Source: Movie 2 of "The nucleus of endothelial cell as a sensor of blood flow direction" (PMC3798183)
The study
The authors grow human umbilical vein endothelial cells (HUVECs) on fibronectin-coated coverslips in microfluidic perfusion chambers, apply controlled shear stress, and ask how the cells respond to the strength and direction of flow. They describe a cell's polarity by a vector from the centre of the nucleus to the centre of the microtubule organizing center (MTOC), compared with the flow direction.

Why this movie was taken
It is part of the basic description of untreated cells under high shear. HUVECs, described as confluent in these experiments, are exposed to 14.5 dyn/cm2. They express GFP–α-tubulin, which labels microtubules; the image is inverted, so stronger signal is darker. The authors take the brightest tubulin signal (darkest here) as the MTOC. There is no separate nuclear colour, and non-expressing cells would not show. Single panel. The black arrow gives flow direction, left to right; the printed clock runs from 0 to 300 min, one image every 10 min. Scale bar 30 µm.

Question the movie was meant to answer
Does the position of the MTOC relative to the nucleus, or the shape and orientation of the cells, change during exposure to flow, and if so how and when?

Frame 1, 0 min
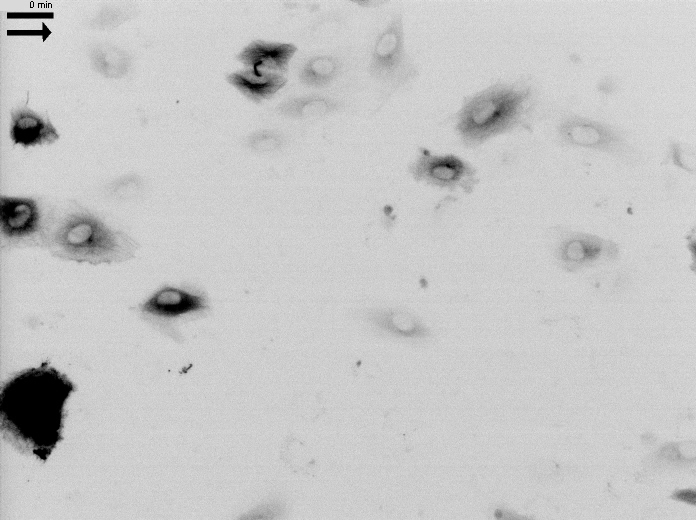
Endothelial cells line blood vessels and sense the drag of flowing blood through their surface, junctions and matrix adhesions, signals that can reorganize actin and microtubules. Microtubules radiate mainly from the MTOC beside the nucleus, supporting organelle positioning and directed transport, so the nucleus-to-MTOC vector gives each cell a readable front-back axis. In other work, endothelial cells under sustained flow often elongate along it and reposition the MTOC, but the direction varies with cell type, shear and time. Here HUVECs meet 14.5 dyn/cm2, testing whether that axis or the cell's shape follows flow, and whether the MTOC or the nucleus does the moving.

At 0 min the cells show no common alignment: some are rounded or polygonal, one is elongated across the flow, others lie obliquely or already roughly along it. Nuclei appear as pale ovals because they exclude GFP–α-tubulin. In the enlarged spread cell, a focal tubulin peak, the likely MTOC, sits against the nucleus on its downstream flank; its neighbour concentrates tubulin mostly beside the nucleus, lateral to the flow. Very strong expressers hide their MTOC by saturation. The empty-looking spaces probably hold non-expressing cells, since the monolayer is described as confluent.

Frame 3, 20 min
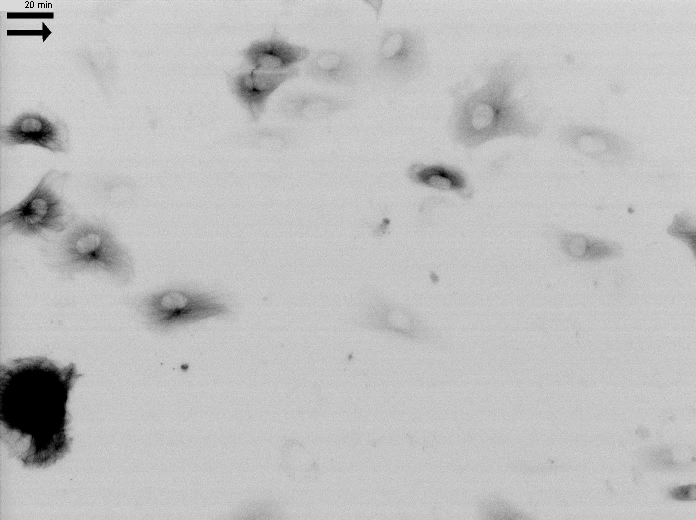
The endothelial cells remodel their edges within 20 minutes, before sharing any axis. The elongated cell extends its downstream end by over 10 µm while its nucleus barely advances, and the compact cell near the upper centre retracts its ragged margin into a narrow spindle. Others spread in several directions, so this looks like local protrusion and retraction, probably Rac- and Rho-driven, rather than collective alignment.

MTOC positions remain mixed: lateral in the elongated cell, downstream in a large spread cell, upstream in the cell at the entry edge. In the spread cell described earlier, the vector has turned from obliquely downstream to nearly lateral, because the nucleus moved downstream by about 5 µm, more than the MTOC did. That hints at nuclear displacement, but one cell is weak evidence.

The bright pair near the top is probably two post-mitotic daughters spreading apart, with a dense midbody-like microtubule bridge between them.

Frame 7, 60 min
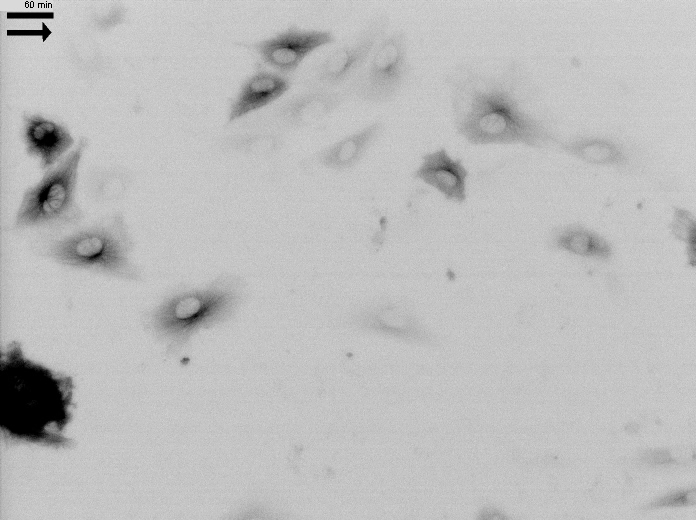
The endothelial cells are still reshaping individually, but several shift downstream as whole bodies, carrying nucleus and MTOC together. In the cell nearest the entry edge, the upstream margin withdraws and the nucleus advances roughly 10 µm, yet the MTOC stays upstream of it, so downstream displacement does not require a downstream-facing vector.

Two other cells rotate their vectors in opposite senses. In the elongated cell, both organelles advance but the MTOC goes further, turning the axis from lateral to obliquely downstream. In the large spread cell, the nucleus moves about 6 µm downstream while the MTOC lags, so it becomes lateral. Nuclear and centrosomal positioning, probably through actomyosin and dynein forces, therefore seem partly independent. The other spread cell hardly turns.

Shape also remains labile: the narrow spindle re-spreads into a polygon, so its earlier elongation was transient. The presumed daughters separate between about 40 and 60 minutes and lose their visible bridge, consistent with abscission; their tubulin peaks face away from each other.

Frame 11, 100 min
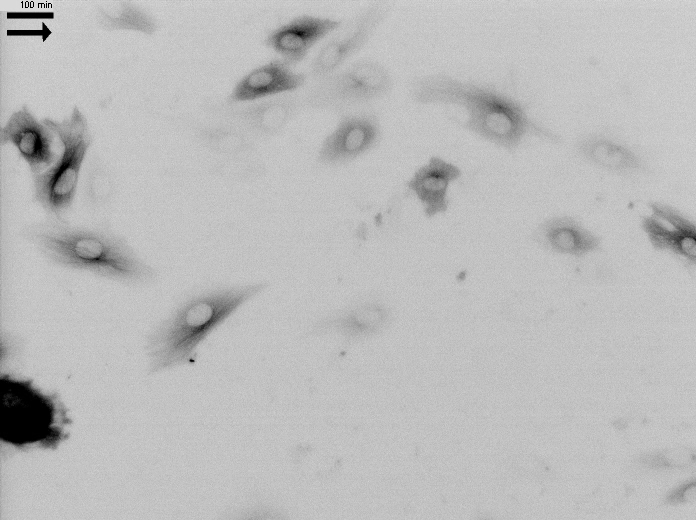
The endothelial cells elongate and migrate, still without a shared direction. The two well-spread cells nearest the entry side draw their broad edges into spindles, with microtubules running along the new long axes. One comes close to the flow line, while the other spans about 95 µm obliquely to it. Anchored ends with actomyosin contraction along the flanks could produce this.

In the longer spindle, the nucleus advances about 7 µm downstream while the MTOC advances only about 4 µm, so the vector swings from obliquely downstream to lateral. In its neighbour neither organelle moves much, so elongation does not require reorientation. The entry-edge cell withdraws its tail and shifts downstream, still with the MTOC upstream.

Whole-cell downstream movement is not general: three cells farther along move upstream by about 9 to 16 µm, as does the cell at the upper entry edge by about 10 µm, while a broad spread cell extends a long process upstream. Opposite movements at once argue against passive dragging and suggest active migration, with flow perhaps only one cue.

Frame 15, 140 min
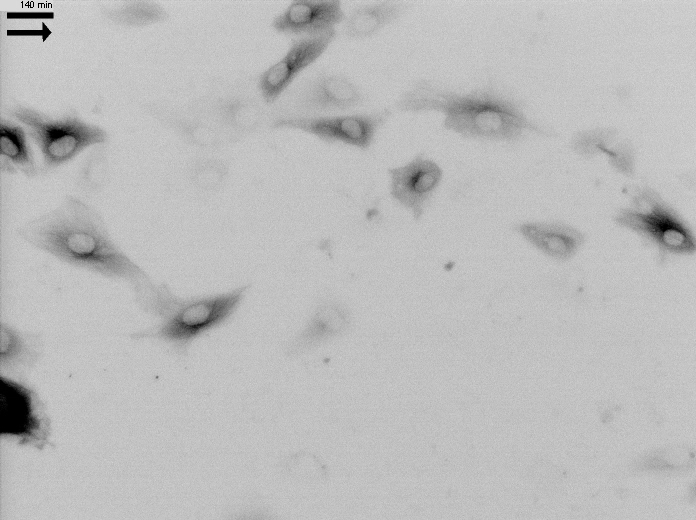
The endothelial monolayer stays proliferative under high shear: a weakly expressing cell on the downstream side rounds up by about 120 min, concentrating tubulin into a compact spindle, and by 140 min has re-spread around a thin microtubule bundle, probably a midbody bridge between daughters. Its interphase vector is lost meanwhile, because centrosomes serve as spindle poles.

Elongation remains reversible. The long oblique spindle withdraws both ends, while its neighbour spreads laterally and a thin process joins the two, although its owner is uncertain. In these cells the MTOC remains mainly lateral. Nearer the top, a polygonal cell becomes a roughly 65 µm spindle almost along the flow, and one cell of the entry pair turns from across to nearly along it, its nucleus moving over 20 µm crosswise.

Several downstream cells shift about 5–14 µm upstream, and a weak expresser moves over 20 µm behind an upstream process. Their MTOCs are upstream or lateral where readable, and the small polygonal cell's swings from lateral to upstream. Others hardly move or go downstream, so stage drift alone cannot explain this; active migration or monolayer streaming is likelier.

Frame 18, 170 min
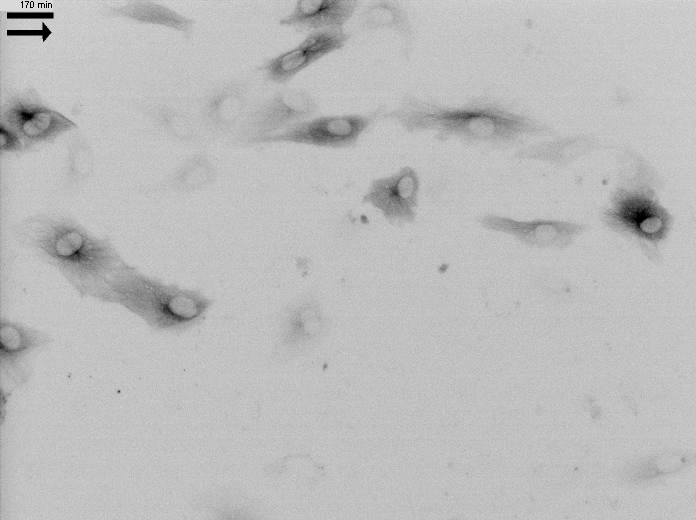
The endothelial cells now turn their polarity and increasingly migrate against the flow. At 140 min about three of eleven readable cells have the MTOC upstream of the nucleus; by 160 min seven of ten do. Most trackable nuclei shift 5–15 µm upstream in 30 minutes, and a weak expresser covers over 25 µm, the opposite of passive dragging. The cells near the upper edge meanwhile move about 5–12 µm downstream, with MTOCs still facing downstream, so uniform stage drift does not explain the movement.

One cell of the joined pair shows repolarization most clearly. It loses its downstream tip and side process and extends a broad front toward its upstream neighbour, and its MTOC swings from lateral to upstream of the nucleus by about 160 min, probably through dynein pulling and front-directed Rac activity. Its nucleus is left near the rear. The small polygonal cell also advances with its MTOC on the upstream side. The neighbour, however, moves upstream with its MTOC obliquely downstream, so the coupling is loose.

A downstream cell stretches to about 70 µm near the flow line, while the bright one beyond it compacts around a still visible nucleus. The presumed daughters move apart and their dense microtubule bundle disappears, but a thin strand still joins them at 170 min, so abscission is probably not yet complete.

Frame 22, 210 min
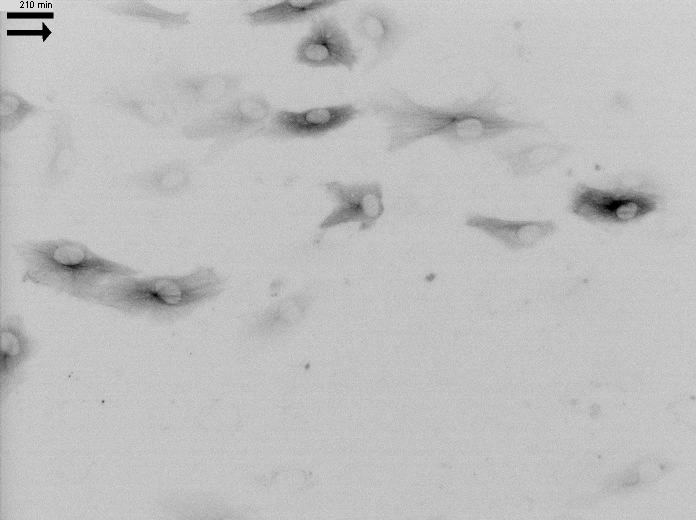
The endothelial cells now more often combine upstream-facing polarity with migration against the flow. The small polygonal cell shows it best: its nucleus travels about 25 µm obliquely upstream with the MTOC ahead, behind a forked front. The bright downstream cell leaves its compact shape and by 210 min has stretched to about 55–60 µm along the flow, MTOC upstream. Beyond the polygonal cell, another fans microtubules into a broad upstream front ahead of a thin tail, probably reflecting front protrusion and rear contraction. In all three the nucleus sits on the downstream side of the cell body while the MTOC stays near its middle, so nuclear placement contributes to the upstream-facing vector.

In the joined pair, the downstream cell keeps its MTOC upstream and turns toward the flow line. Its neighbour's MTOC becomes lateral with no net upstream nuclear movement. Near the upper edge, a cell moves about 15 µm downstream, its MTOC still obliquely on that side. The strand between the recently divided daughters is no longer visible from about 200 min, consistent with abscission.

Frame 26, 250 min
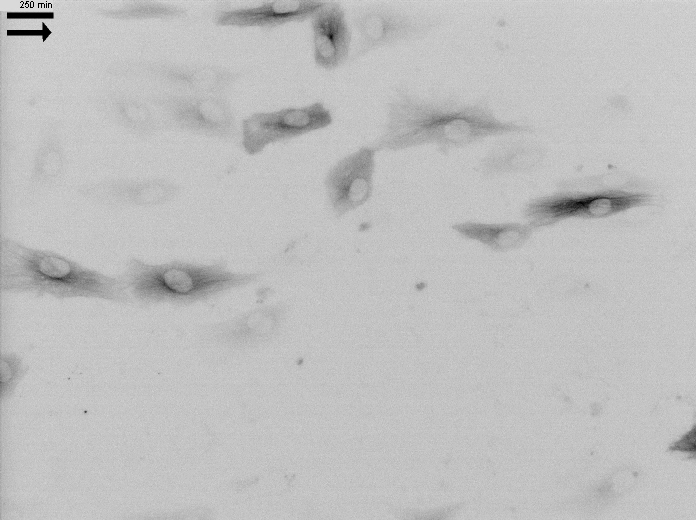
Most endothelial cells keep migrating against the flow, now usually as streamlined spindles or with broad upstream fronts. The strongest expresser illustrates this best: it stretches to about 80 µm along the flow and its nucleus advances roughly 17 µm upstream, with the tubulin peak staying upstream. A weak expresser covers about 27 µm, also with its tubulin focus on the upstream side. The neighbour behind it pushes out a blunt, microtubule-poor lobe, probably an actin-driven front, as its nucleus follows by about 13 µm.

Polarity remains reversible. The downstream cell of the joined pair separates by about 240 min and loses its upstream-facing focus; tubulin becomes diffuse or lateral and its nucleus shifts about 7 µm downstream, though its body lies along the flow. Alignment and MTOC direction are therefore separable. The small polygonal cell replaces its forked front with an extension across the flow, and the upper cell also narrows crosswise, its MTOC becoming lateral. Local contacts or unlabelled neighbours may be overriding flow here.

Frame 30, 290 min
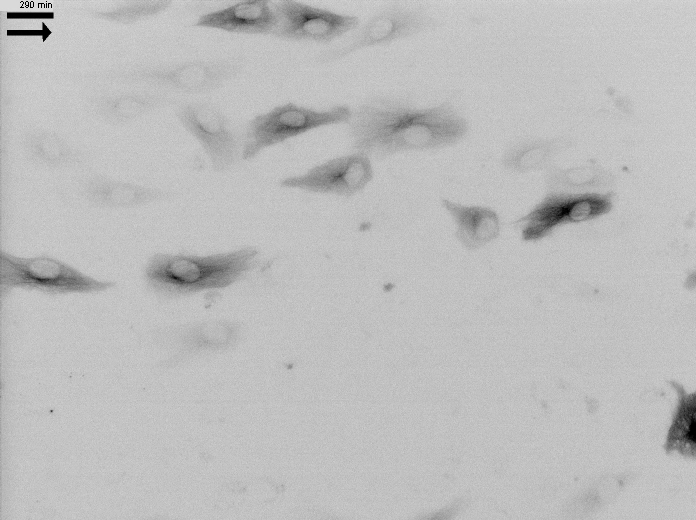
The endothelial cells mostly realign with the flow and advance against it, completing the protrusion-retraction cycle. The broad-fronted cell withdraws its tail by about 40 µm as its nucleus moves roughly 25 µm upstream, its MTOC ahead and to one side. The strongest expresser also pulls in its rear, shortening to about 55 µm, while its nucleus advances some 13 µm behind an upstream MTOC and a new oblique lobe forms, probably a fresh actin-driven front.

Two crosswise detours prove temporary. The small polygonal cell replaces its transverse extension with a long upstream process; its MTOC stayed upstream of the nucleus throughout, so the detour changed its shape without turning its polarity. The upper cell turns from across to along the flow beside its neighbour, and its tubulin peak becomes obliquely upstream. The downstream member of the former pair remains an exception, withdrawing its upstream edge as its nucleus shifts slightly downstream.

Specks now move in opposite directions, some about 20 µm upstream and others about 6–10 µm downstream, so uniform drift cannot explain the motion; some probably ride on unlabelled cells.

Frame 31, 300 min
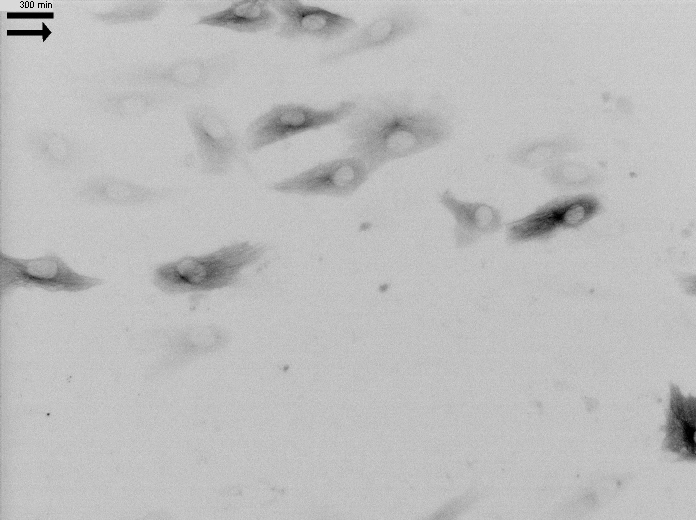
The endothelial cells end the exposure still migrating, and most nuclei that move go against the flow. The strongest expresser turns its oblique lobe into a broad front filled with near-parallel microtubules. That front gains about 10 µm, the rear withdraws about 8 µm and the nucleus advances about 4 µm, with the MTOC still upstream. The small polygonal cell's nucleus also moves about 8 µm behind an upstream MTOC.

In the broad-fronted cell, the nucleus moves roughly 11 µm upstream and the MTOC somewhat less, so the vector becomes more lateral: nuclear movement alone can shift this readout. The downstream member of the former pair again moves about 4 µm downstream, its upstream edge retracting.

Over five hours, mostly lateral or downstream vectors therefore give way, mainly between about 140 and 160 min, to upstream ones, seven of nine readable cells at 300 min, with more flow-aligned spindles and repeated reversals. Shear probably biases an active migration cycle rather than locking polarity, although this movie has no static control.

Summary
Endothelial cells sense shear at their surface, junctions and adhesions, and translate it into cytoskeletal rearrangement. GFP–α-tubulin shows the microtubule array and its organizing focus, and the nucleus as a pale oval. At 0 min the HUVECs share no axis, and most MTOCs lie lateral to or downstream of the nucleus. During the first hour they reshape individually, some shifting downstream, while presumed daughters spread apart. By 100 min several become spindles, but others move upstream and elongation often reverses. One cell divides at about 120–140 min. Between about 140 and 160 min upstream-facing MTOCs become the majority and migration against flow becomes common. The small polygonal cell travels about 65 µm upstream overall, most of it after 60 min. By 250 min many cells lie along the flow, and at 300 min most moving nuclei still go upstream. Individual cells repeatedly extend fronts, withdraw tails and turn, so shear probably biases an active migration cycle driven by actin protrusion, actomyosin contraction and microtubule forces, without fixing its direction.

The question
The movie answers partly. MTOC position does change: the MTOC lies upstream of the nucleus in one of ten readable cells at 60 min, about three of eleven at 140, seven of ten at 160 and seven of nine at 300. Much of the turn reflects where the nucleus sits. In the few well-separated cells, the nucleus goes from about 5 µm upstream of the middle of the tubulin-labelled body in the first hour to about 8–9 µm downstream of it from 140 min, while the MTOC stays within a few µm of the middle; one cell later loses this arrangement. The cells still move upstream, so the nucleus lags inside an advancing body rather than being carried downstream. Shape changes too: transient spindles appear by 100 min, and alignment with flow is more common at 250–300 min, but incomplete. A companion movie at the same shear agrees: the authors' nucleus-to-Golgi vectors go from one of eleven upstream at 0 min to ten of eleven at 200 and 300 min. Few cells are labelled here, some MTOCs are saturated or diffuse, and there is no static control, so dependence on shear remains unproven.

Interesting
First, migration and MTOC direction are loosely coupled. Between 250 and 300 min the large spread cell moves its nucleus about 35 µm upstream while its MTOC becomes lateral. The MTOC vector may follow nuclear mechanics without steering the cell. I am fairly sure of the observation, unsure of the cause. In other work, endothelial nuclei shift downstream within hours of flow, and within seconds of a passing air bubble (PMC9247619), and HUVECs without centrosomes still polarize and migrate (PMC5898915). Centrosome ablation or disrupting nucleus–cytoskeleton (LINC) coupling under flow, with tracking, would test it.

Second, the presumed daughters show tubulin foci facing away from each other at 60 min, across the flow, yet both face obliquely upstream by 300 min. Division may set an initial polarity that shear overwrites. One pair makes this tentative. Tracking many sister pairs with a centrosome marker, with and without flow, would test it.

Third, surface specks move unequally, often upstream, while one near mid-field stays almost still from 170 to 300 min. Unlabelled cells may carry some, implying that much of the monolayer streams against flow. Confidence is low. Labelling all nuclei and junctions, with fixed fiducial beads, would separate streaming from drift.

